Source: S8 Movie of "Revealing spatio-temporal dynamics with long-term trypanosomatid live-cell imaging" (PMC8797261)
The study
The authors confine motile procyclic (insect-form) Trypanosoma brucei in liquid medium inside agarose microwells, so that live cells can be filmed for up to about a day, and use this to study cell division and loss-of-function treatments.

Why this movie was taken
It follows cells induced for RNAi against TOEFAZ1, a cytokinesis protein located at the tip of the new flagellum attachment zone, in the same well as control "sentinel" cells. Sentinels carry no TOEFAZ1 RNAi and express inducible cytosolic mClover3 (one methods passage says mNeonGreen); they monitor imaging toxicity in the well. Both were induced for 16 h before plating (the figure legend says 12 h). Left panel: DIC, all cells. Right panel: simultaneous mClover3 fluorescence, sentinels only. Yellow diamonds track the two initial RNAi cells in both panels. Well 100×100×5 µm, 40× objective, one frame every 10 min; stated duration 20 h, although 145 frames would span about 24 h. Scale bar 20 µm; no printed clock.

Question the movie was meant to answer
How do TOEFAZ1 RNAi cells and sentinel cells sharing a well compare in shape and division over time?

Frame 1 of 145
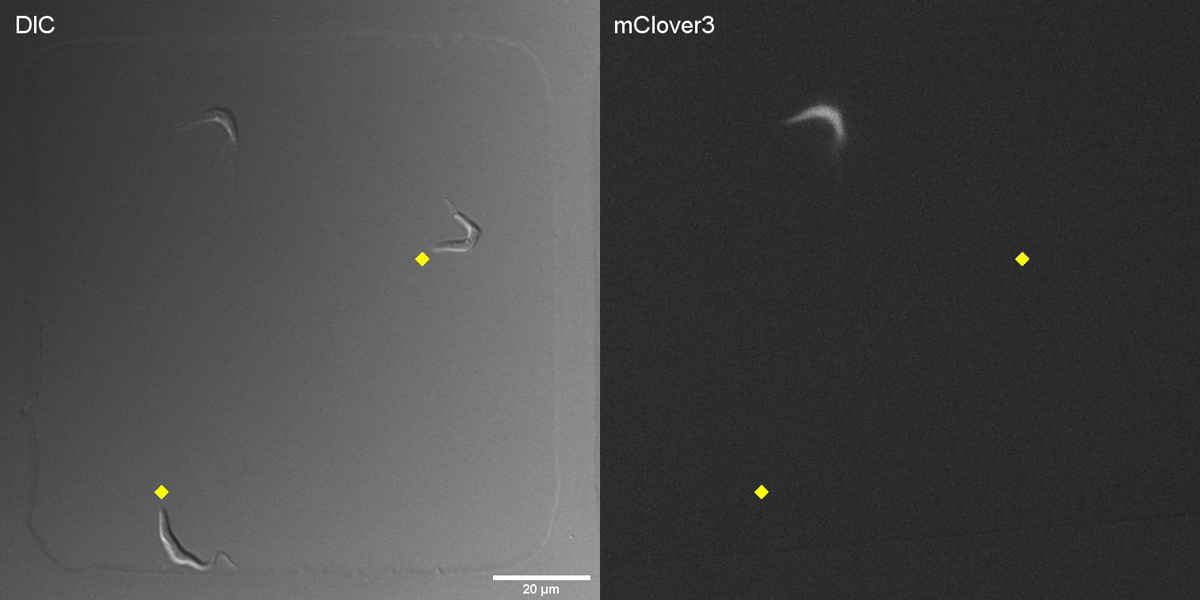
The well holds three procyclic trypanosomes, two depleted of TOEFAZ1 and one sentinel that can still make the protein, sharing the same medium and light exposure. Each cell is shaped by a corset of microtubules beneath its membrane, and its beating flagellum is fastened along the body by the flagellum attachment zone. Known work shows that before dividing, a trypanosome builds a second flagellum and attachment zone and segregates its duplicated DNA. TOEFAZ1 at the anterior tip of the new zone then helps start a furrow that runs lengthwise toward the posterior. Without it, furrowing is expected to be impaired while organelle and nuclear duplication continue, so cells should enlarge and gain flagella and nuclei. Sentinel division tests whether the well itself still supports growth.

For now, all three cells look slender, with none grossly enlarged despite 12–16 h of induction. Only the sentinel carries cytosolic mClover3; both tracked RNAi cells are dark in that channel. One RNAi cell is sharply bent, and the other has a wavy free flagellar tip projecting beyond its body, postures consistent with active flagella. The sentinel's smeared end probably reflects swimming or defocus. Neither nuclear number nor cell-cycle stage can be read here.

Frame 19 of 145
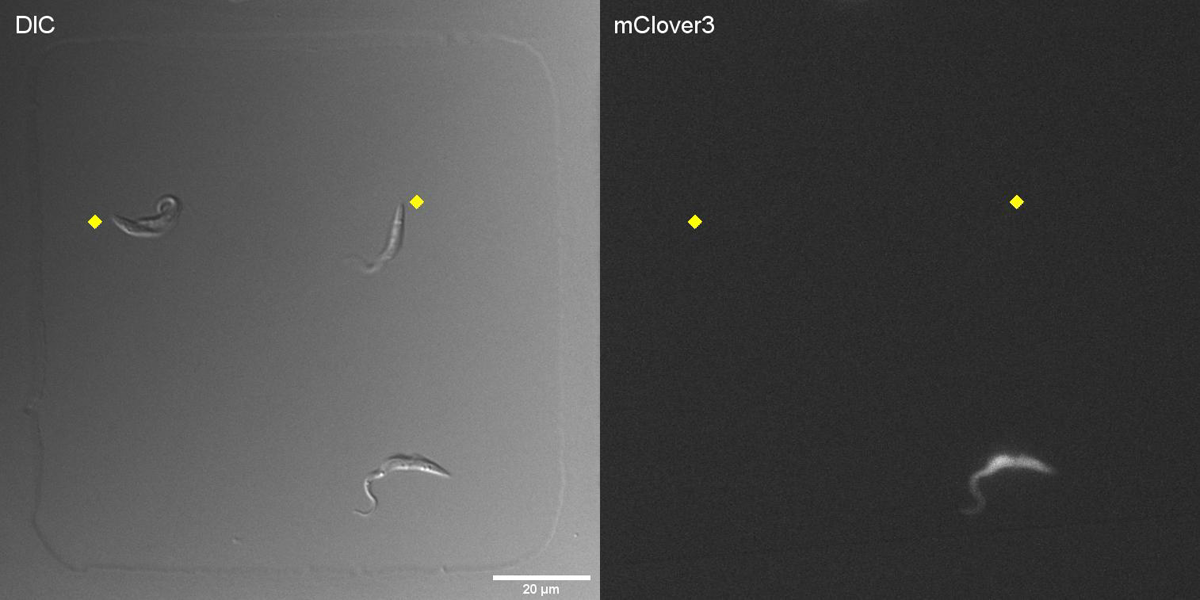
All three trypanosomes spend these roughly three hours swimming and probably growing, but none divides: there are still two RNAi cells and one sentinel. Each turns up in a different part of the well and in a new bend, so their flagella are still driving the flexible, microtubule-supported bodies. TOEFAZ1 depletion has therefore not visibly stopped motility, as expected if its main role is in cytokinesis rather than flagellar beating.

The lack of division is not yet a phenotype. Procyclic cells typically take about 8–10 h per cycle, and the sentinel has not divided either. It keeps a strong mClover3 signal that tapers into its thin anterior end, arguing against gross lysis or loss of cytosol.

One RNAi cell now looks stouter, with its anterior end curled back. It may be further through its cycle and preparing to divide, but bending or rolling could give the same outline, and a second flagellum cannot be confirmed.

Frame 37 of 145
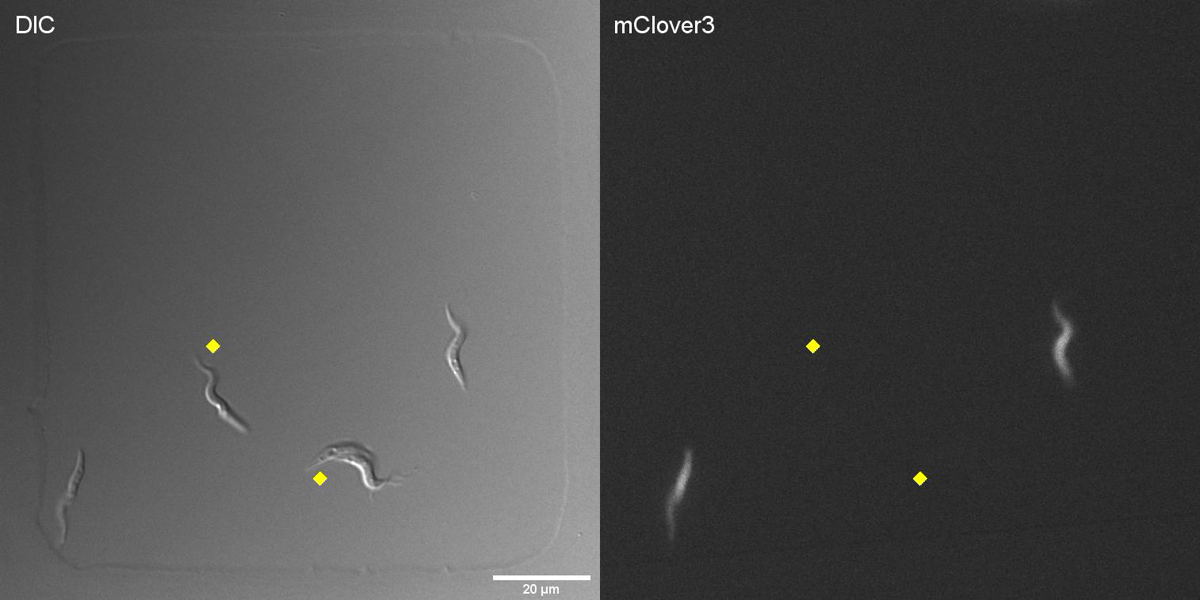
The sentinel completes cytokinesis at about 4 h, so the well supports at least one division. Within 10 min its mClover3-filled body went from a single stout cell to two bodies meeting at their blunt tips in a V, their thin, wavy ends pointing apart. This fits daughters still joined near their posterior ends, the last connection to break in procyclic cells (PMC4159584). They held the V for at least 10 min and were swimming far apart 10 min after that. Both are now slender and fluorescent, each having inherited about half the parent's cytosolic signal. They met or crossed several times afterwards, parting each time, so those were contacts between finished cells.

Neither RNAi cell has divided. One remains slender, while the other is clearly broader and longer than either sentinel daughter. Its outline is about a quarter larger than 3-4 h earlier and its bulk persists through changing postures, strengthening the earlier suspicion of real growth over a rolling effect. It may have duplicated its organelles while furrowing is delayed by TOEFAZ1 loss, but an ordinary predivision cell would also be large, and its flagella and nuclei cannot be counted. Both RNAi cells still move around the well. At about 6 h, failure to divide remains suggestive only.

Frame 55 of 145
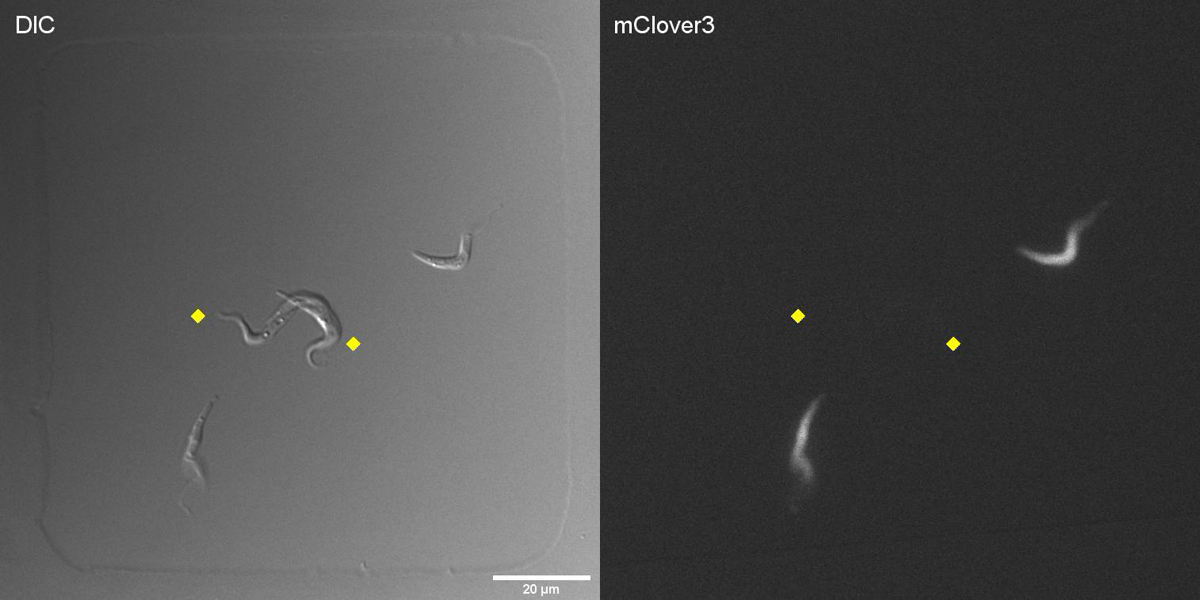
The larger TOEFAZ1-depleted cell still fails to divide at about 9 h, and delay now explains it better than ordinary predivision size. It has looked stout since about 3 h, whereas the sentinel went from one stout body to separate daughters within half an hour. From about 8 h its blunt end, opposite the wavy flagellated one, repeatedly shows two tips, one a straight rod angled away from the body. This suggests that the posterior is splitting. In procyclic cells, loss of this protein is known to open an alternative furrow from the nascent posterior end (PMC6495339), which would fit, but the tips seem to close together in some postures, folding remains possible, and flagella cannot be counted.

The slender RNAi cell also remains single. It now lies against or across the large one; they were clearly separate 10 min earlier, so this is contact between two cells, not a division intermediate. Both keep changing position, so motility persists.

The two sentinels stay slender and fluorescent without dividing again, as expected about 5 h after cytokinesis. They met end to end and later crossed, parting each time, which supports chance contact.

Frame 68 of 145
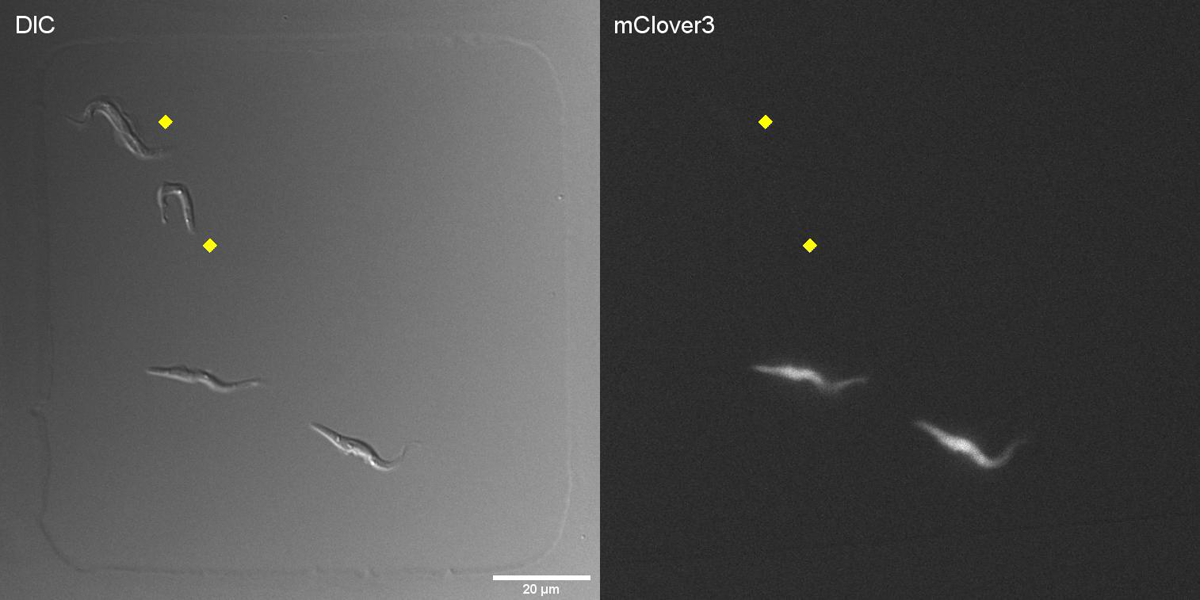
The larger TOEFAZ1-depleted cell still does not complete cytokinesis at about 11 h, now beyond a typical procyclic cycle of 8-10 h. It stays broad while swimming across the well and back. Its body shows lengthwise ridges, so it has probably built extra flagella, and its blunt posterior end again appears double in at least one posture. In others the end looks single, so any posterior split is shallow or closes up, and no daughter separates. Neither flagella nor nuclei can be counted.

The slender RNAi cell also remains single, without the other's enlargement. Depletion may vary between cells, but a block in furrowing alone would not keep a cell small; this one may be cycling slowly or paused before duplication.

The sentinels remain two, about 7 h after dividing, but each now carries roughly twice the mClover3 it had after separation, so they are growing and still making reporter. Midway they overlapped in a Y resembling late cytokinesis, but they had been separate 10 min before and were separate again 10 min later, so this was crossing, not division. Their continued swimming and growth argue against severe damage from imaging.

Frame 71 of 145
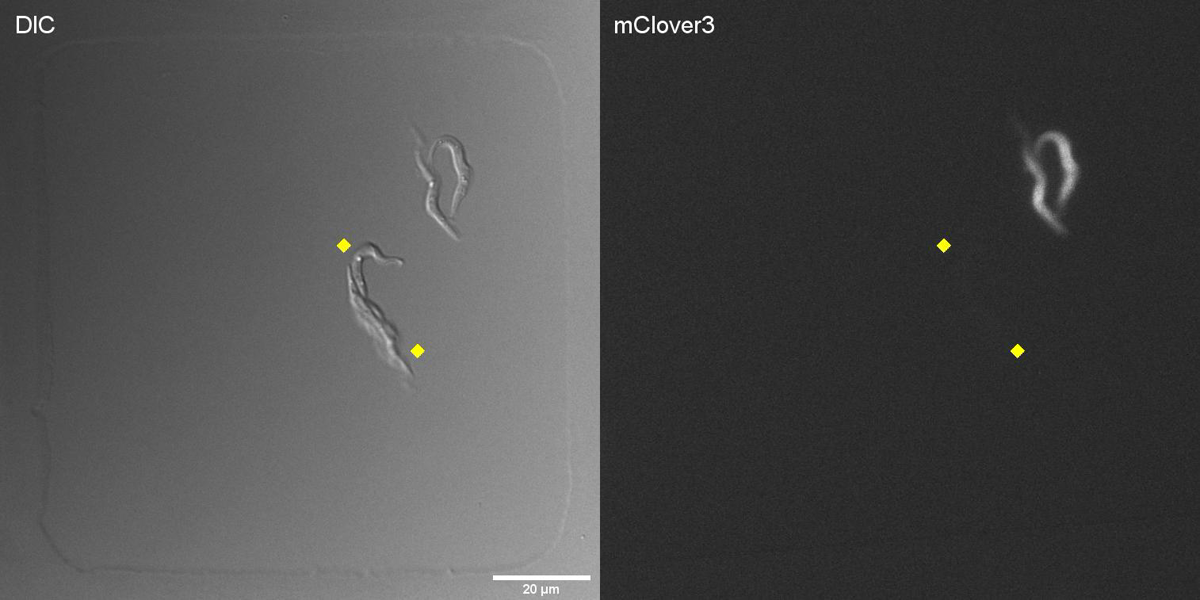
The two TOEFAZ1-depleted cells come into contact, and neither divides. They were clearly apart 20 min ago, then met end to end. Ten minutes later they are still touching or overlapping near the centre of the well, so the long hooked outline is two cells rather than one giant cell or a late division. Staying together while changing position could mean their beating flagella or bodies are briefly entangled, but two chance encounters in a crowded, shallow well would look the same.

The larger cell keeps its broad, lengthwise-ridged body both alone and in contact. This still fits growth and flagellum duplication without a completed furrow, although the overlap now makes its projections harder to assign.

The sentinels also remain two. They swam far apart and now lie side by side, one bent into a loop, with separate mClover3-filled bodies. At about 7.5 h after their division they are probably late in the next cycle but not yet overdue, so their lack of division does not suggest imaging damage.

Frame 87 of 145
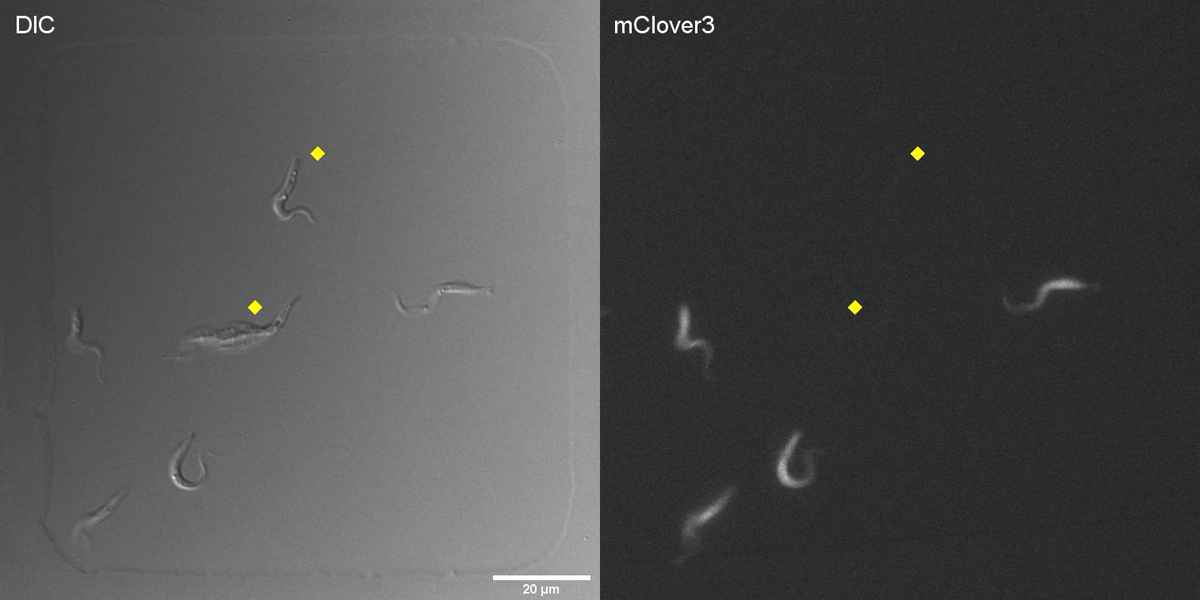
Both sentinels complete a second round of cytokinesis, taking their number from two to four, while neither TOEFAZ1-depleted cell divides. At about 12.5 h one sentinel appears as a bent pair of mClover3-bright bodies with thin ends pointing apart, probably daughters still joined posteriorly, and 10 min later there are three separate sentinels. The other sentinel divides about 100 min afterwards: its body is forked at 14.2 h and four cells swim separately at 14.3 h. The two second cycles therefore lasted about 8.5 and 10 h, normal for procyclic cells, so the shared medium and light exposure are still supporting growth.

This makes the RNAi cells' failure to divide much harder to blame on the well. The larger one remains broad and ridged, and in two clear views its blunt posterior end splits into a V, one arm a straight rod without a flagellum. That fits a furrow opening from the posterior but not running through, as known for procyclic cells lacking this protein (PMC6495339). Its nuclei remain uncounted. The other is still single and only modestly sized, so it may be cycling slowly or arrested earlier.

The two RNAi cells separated, touched again and parted more than once, which weakens the idea of lasting entanglement.

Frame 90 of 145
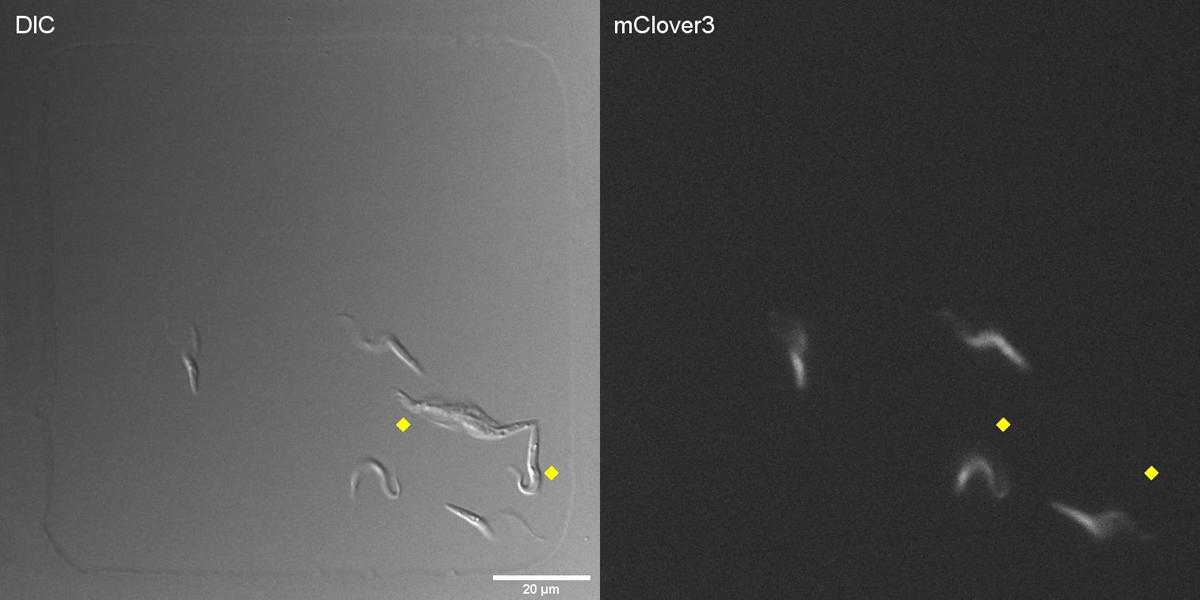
The two TOEFAZ1-depleted cells remain undivided at nearly 15 h but keep swimming vigorously. Ten minutes before this frame they were at opposite ends of the well; now they touch end to end, so the long, sharply bent outline is two cells in contact. Such a fast crossing by the larger one shows that its flagellar beating still moves a body with more than twice the outline area of the smaller RNAi cell. Its thick, ridged middle persists through each posture, still fitting growth and flagellum duplication without a completed furrow. The other cell stays single and much smaller, so the two probably remain at different cycle stages or depletion levels.

The sentinels still number four. Two met in a V much like late cytokinesis, but four separate cells were present both before and after, so they only touched. A V therefore indicates division only when the cell count then rises, as it did in the earlier rounds.

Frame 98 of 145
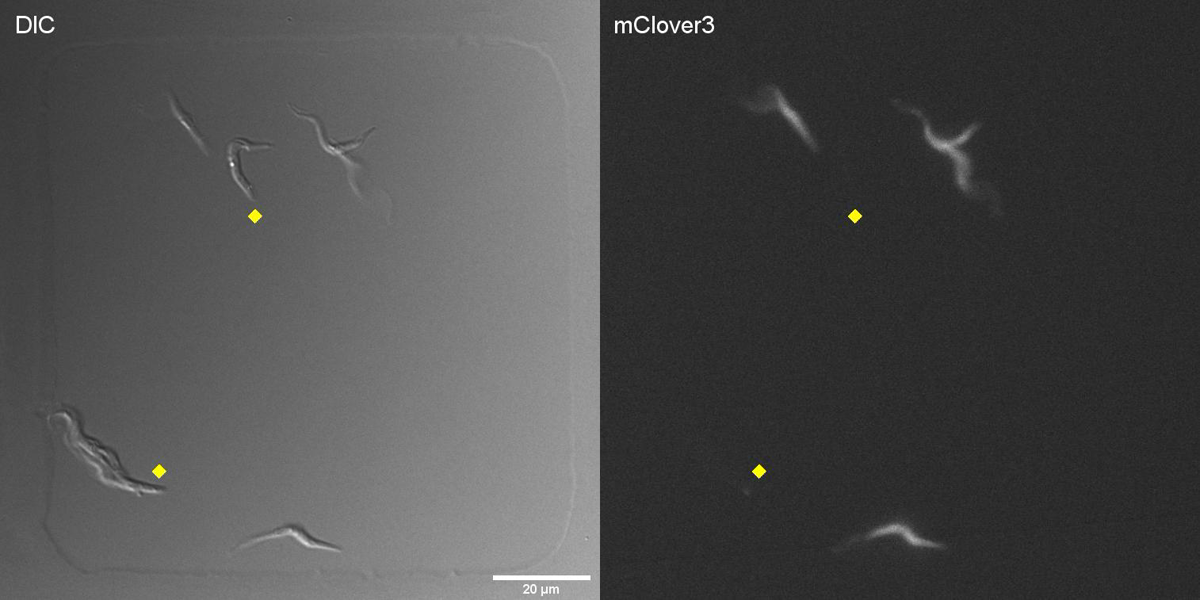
The larger TOEFAZ1-depleted cell is still swimming as one undivided body at about 16 h, so it has stayed in division failure through two rounds of sentinel cytokinesis. It crosses the well repeatedly and its long, broad body now shows several roughly parallel lengthwise ridges. These probably mark multiple flagella and their attachment zones along a shared cell body, meaning assembly continues without a completed furrow. Its posterior end again opens into a V in one posture, with a straight second arm, then looks single in others, as if the split halves can lie together. No daughter is released.

The smaller RNAi cell also remains single. It is often sharply hooked and looks granular, yet it covers most of the well's length within 10 min, so it is still motile. Slow cycling or an earlier arrest remains possible.

The sentinels stay at four, repeatedly touching or crossing in pairs and then separating, including one pair now overlapped. Only about 2 and 3.5 h after their latest divisions, no new cytokinesis is expected.

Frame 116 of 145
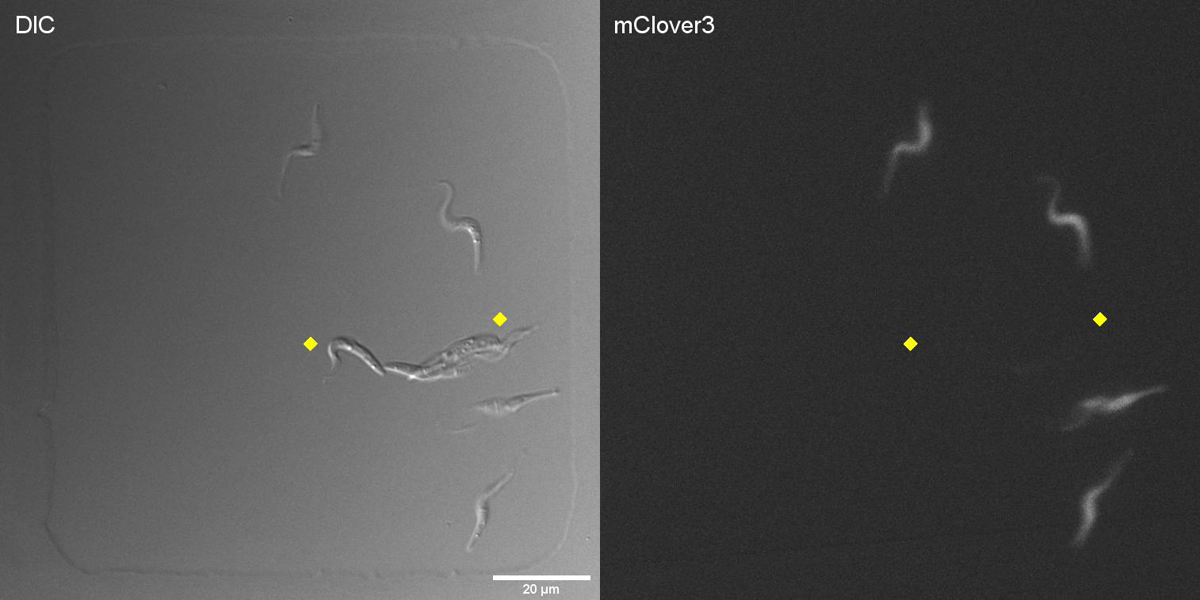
The larger TOEFAZ1-depleted cell still fails to divide at about 19 h, some 16 h after it first looked stout. Its body now has rounded bumps along its thick middle as well as lengthwise ridges. These could be several nuclei, swollen vesicles or vacuoles, or folds between attached flagella, and DIC cannot distinguish them. Its posterior end forked again at about 17-17.5 h, with a rod-like second arm held at a wide angle, and the body later looked compact, so a posterior split may be persistent but has not released a daughter.

This cell lingered in one part of the well for over an hour, turning and changing posture between frames, then crossed the well, so its flagella still propel it. The smaller RNAi cell remains single and hooked. It now meets the larger one end to end, but they were apart 10 min earlier, so their continuous outline is contact rather than division.

The sentinels remain four slender, fluorescent swimmers. About 5 and 6.5 h after their latest divisions, they are probably mid-cycle, and their continued motility argues against general damage. Their mClover3 per cell has stayed level since the second round, whereas it was climbing at this age in the previous cycle, so growth or reporter synthesis may be slowing.

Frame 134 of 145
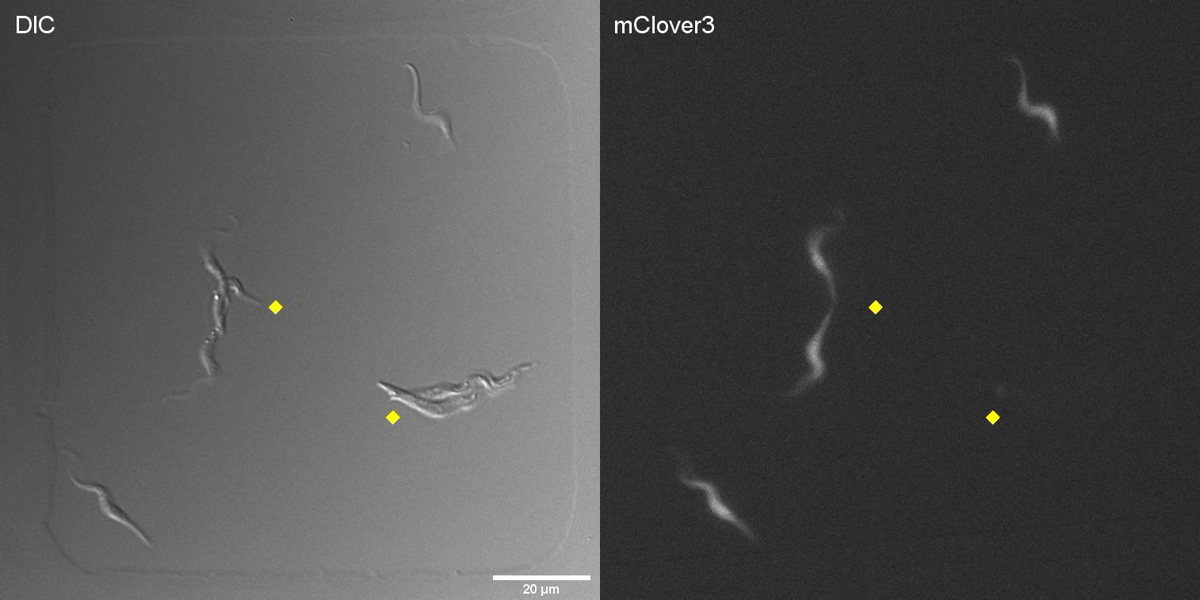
The larger TOEFAZ1-depleted cell remains one connected, overgrown body at about 22 h. It swims between distant parts of the well, so its flagella still generate thrust. Its broad middle now looks split into two lengthwise strands with a gap between them and wavy projections at the anterior end, while its blunt posterior end is forked in several frames. This probably reflects several flagella on a body partly cleft from the posterior, but looped flagella could also enclose such a gap, and no daughter has separated. A very faint mClover3-channel spot accompanies this cell in several frames; it is probably autofluorescence, perhaps from a lysosome or vacuole, rather than reporter expression.

The smaller RNAi cell also remains single, often hooked or folded double, yet still motile. It now touches two sentinels.

Those two sentinels meet at what are probably their posterior ends, since their wavy flagellar ends point away, but the count stays at four before and during this contact, so no new division has occurred. Their third round is due or nearly so, about 8-9.5 h after the second. Yet mClover3 per cell remains level, where it had roughly doubled by this age in the previous cycle. Growth may have slowed, although bleaching or weaker induction would also flatten the signal.

